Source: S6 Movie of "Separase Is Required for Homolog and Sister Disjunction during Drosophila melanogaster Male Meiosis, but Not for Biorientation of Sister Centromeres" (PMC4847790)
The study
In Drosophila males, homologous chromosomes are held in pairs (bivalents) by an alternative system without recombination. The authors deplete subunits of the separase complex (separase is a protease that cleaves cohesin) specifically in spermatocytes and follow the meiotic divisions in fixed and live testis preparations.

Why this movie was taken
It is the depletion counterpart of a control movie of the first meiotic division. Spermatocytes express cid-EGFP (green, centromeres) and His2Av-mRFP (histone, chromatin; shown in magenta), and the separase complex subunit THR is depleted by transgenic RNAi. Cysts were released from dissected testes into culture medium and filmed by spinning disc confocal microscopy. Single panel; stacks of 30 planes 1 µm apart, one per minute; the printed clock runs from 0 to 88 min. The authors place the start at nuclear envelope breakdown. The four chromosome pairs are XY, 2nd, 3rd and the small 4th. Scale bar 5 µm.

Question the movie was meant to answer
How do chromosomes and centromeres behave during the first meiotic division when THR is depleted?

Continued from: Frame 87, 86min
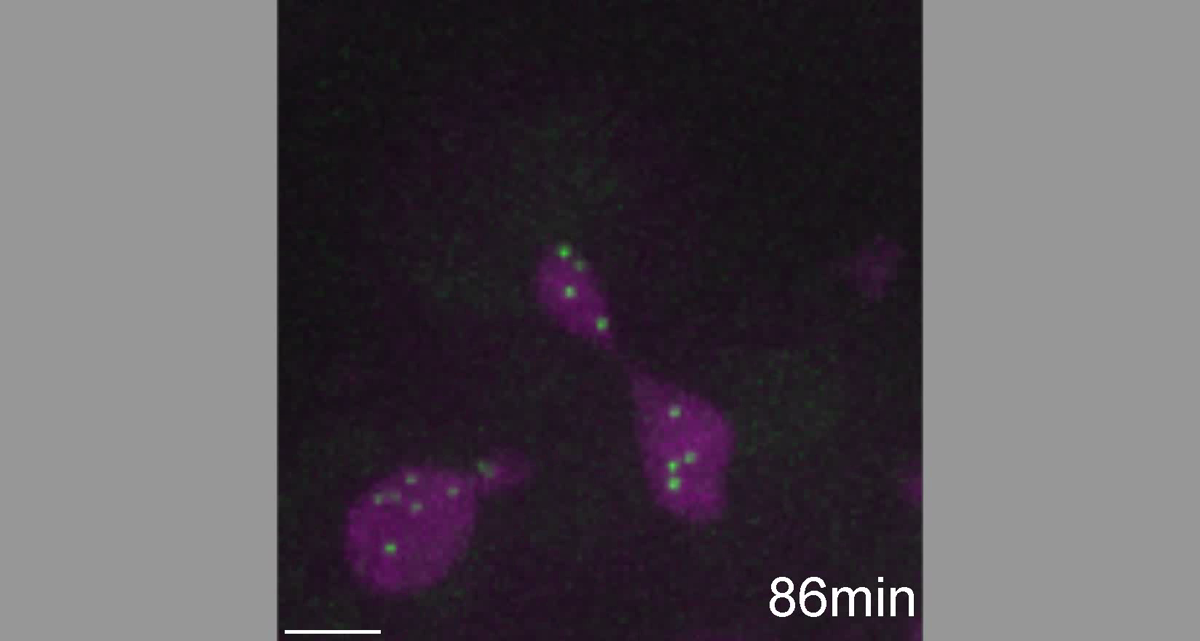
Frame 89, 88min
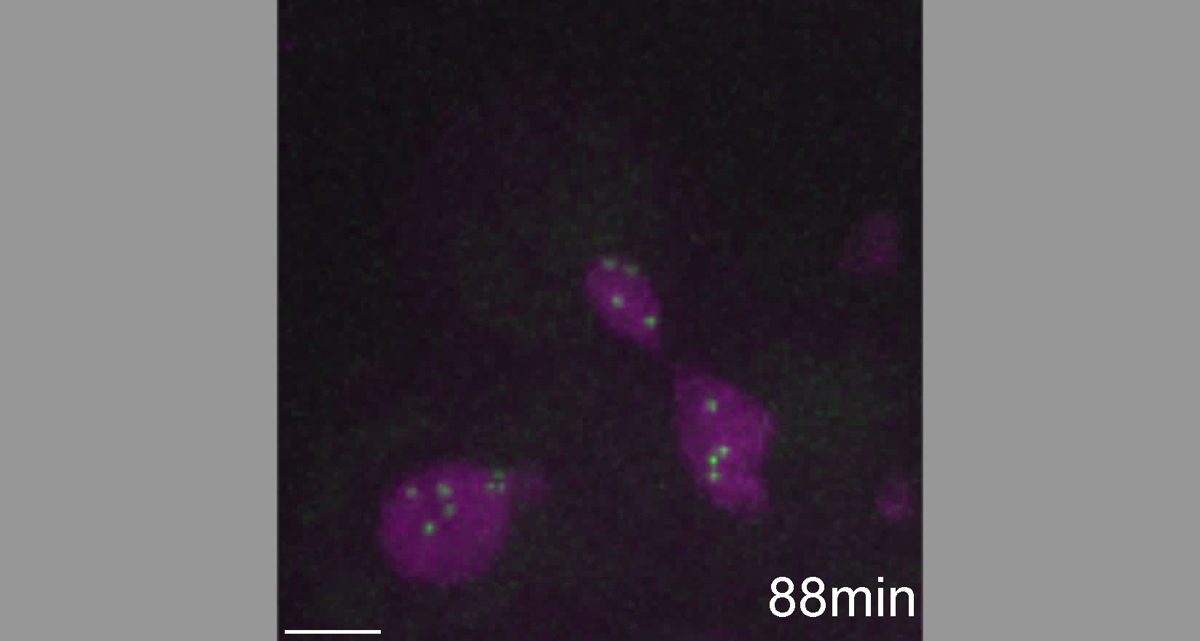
The movie ends with the neighbour's chromatin still joined and the central cell's halves still nearly touching, after a failed homolog separation. In the central cell the middle centromeres come back from about 5.9 to 5.4 µm apart and the outermost from about 13.5 to 12.5 µm, undoing the lengthening seen at 86 min. This back-and-forth favours turning in depth over renewed stretching. The pointed chromatin tips still face each other. His2Av-mRFP nearly bridges them at 87 min but is faint by 88 min, so a thin tether is likely rather than proven.

In the neighbour, three centromeres now cluster at the neck. They are probably the small lobe's pair, resolved again, plus one large-lobe centromere brought alongside, because about five remain elsewhere and the total stays near eight. The fading small lobe is probably turning behind the large one.

Across 88 minutes, biorientation and furrowing proceeded while the bivalents failed to come apart cleanly, which supports a requirement for THR, and so presumably separase, in releasing these crossover-free homologs. The intact sister centromeres do not add to that case, because they stay together in normal meiosis I. Which linkage separase cuts cannot be seen here; later work finds that it cleaves the conjunction protein UNO and that uncleavable UNO blocks homolog separation (PMC7529252).

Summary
In meiosis I, the spindle pulls homologous centromeres toward opposite poles and an anaphase trigger must then release the homologs. Here THR depletion should disable separase and block that release. At 0 min the spermatocyte loses its nuclear compartment, with its chromatin in separate territories and about eight centromeres. By 13 min the bivalents congress, and by 20 min they form one cluster with centromeres roughly facing opposite ways. From 25–29 min the centromeres are pulled 6–6.5 µm apart and stall, while the chromatin stays continuous. A furrow dents the cell by 31–32 min and closes on the unseparated chromatin, which is probably squeezed as well as pulled. By 45 min it is a thin bridge: centromeres lie 3+1 / 1+3, yet one side holds about four-fifths of the chromatin. The centromere span reaches about 15 µm by 56 min. Nuclei then re-form, swelling and brightening, and the halves draw somewhat closer. The bridge cannot be followed clearly from about 53 min until 78–82 min, when the pointed ends nearly meet. The neighbour ends with about six centromeres in a large lobe joined to a small lobe with two.

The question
The movie, read beside its control, answers this well for what the chromosomes do. Congression and biorientation look normal, and the attempt at separation starts at about the usual time (25 min here, 27 min in the control). In the control the centromere span then rises from about 6 to 16 µm in two minutes, giving two equal chromatin sets with four centromeres each; here it stalls near 6 µm and chromatin parts only as the furrow closes. The central cell's centromeres divide 4:4, whereas the neighbour's divide about 6:2, so the outcome varies. Sister centromeres stay unresolved; this is also normal in meiosis I and does not itself reveal THR loss. Two cells without a rescue cannot prove causation, and the central bridge may have survived or been cut; in other THR-depleted spermatocytes it is often cut by cytokinesis (PMC7529252).

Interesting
1. One presumed homologous pair of centromeres stays in the central cell's bridge while three lie at each outer end (41–56 min). Bivalents may differ in how strongly they are linked, or this pair may simply have lain under the furrow. Pairing is inferred, so confidence is low to moderate. Chromosome-specific FISH or live locus tags would identify the pair.

2. Centromeres divide equally but chromatin does not (45–88 min). Arms probably stay linked and end up on one side. The asymmetry is clear; its cause is a guess. Candidates are the conjunction proteins, arm cohesin or DNA entanglement. In the companion THR-depletion movie an MNM spot persists on the stretched chromatin, and separase is now known to cleave the conjunction protein UNO (PMC7529252). Arm FISH, and removing MNM or UNO in THR-depleted cells, would separate the candidates.

3. Furrowing begins and nuclei re-form despite unreleased chromatin, so exit seems not to wait for homolog separation. I am fairly confident of the furrow, but not that cytokinesis finishes. Labelled tubulin, myosin, membrane and nuclear envelope, filmed longer, would show how much of the stretching is furrow squeezing and whether the bridge is cut or holds up the daughters.

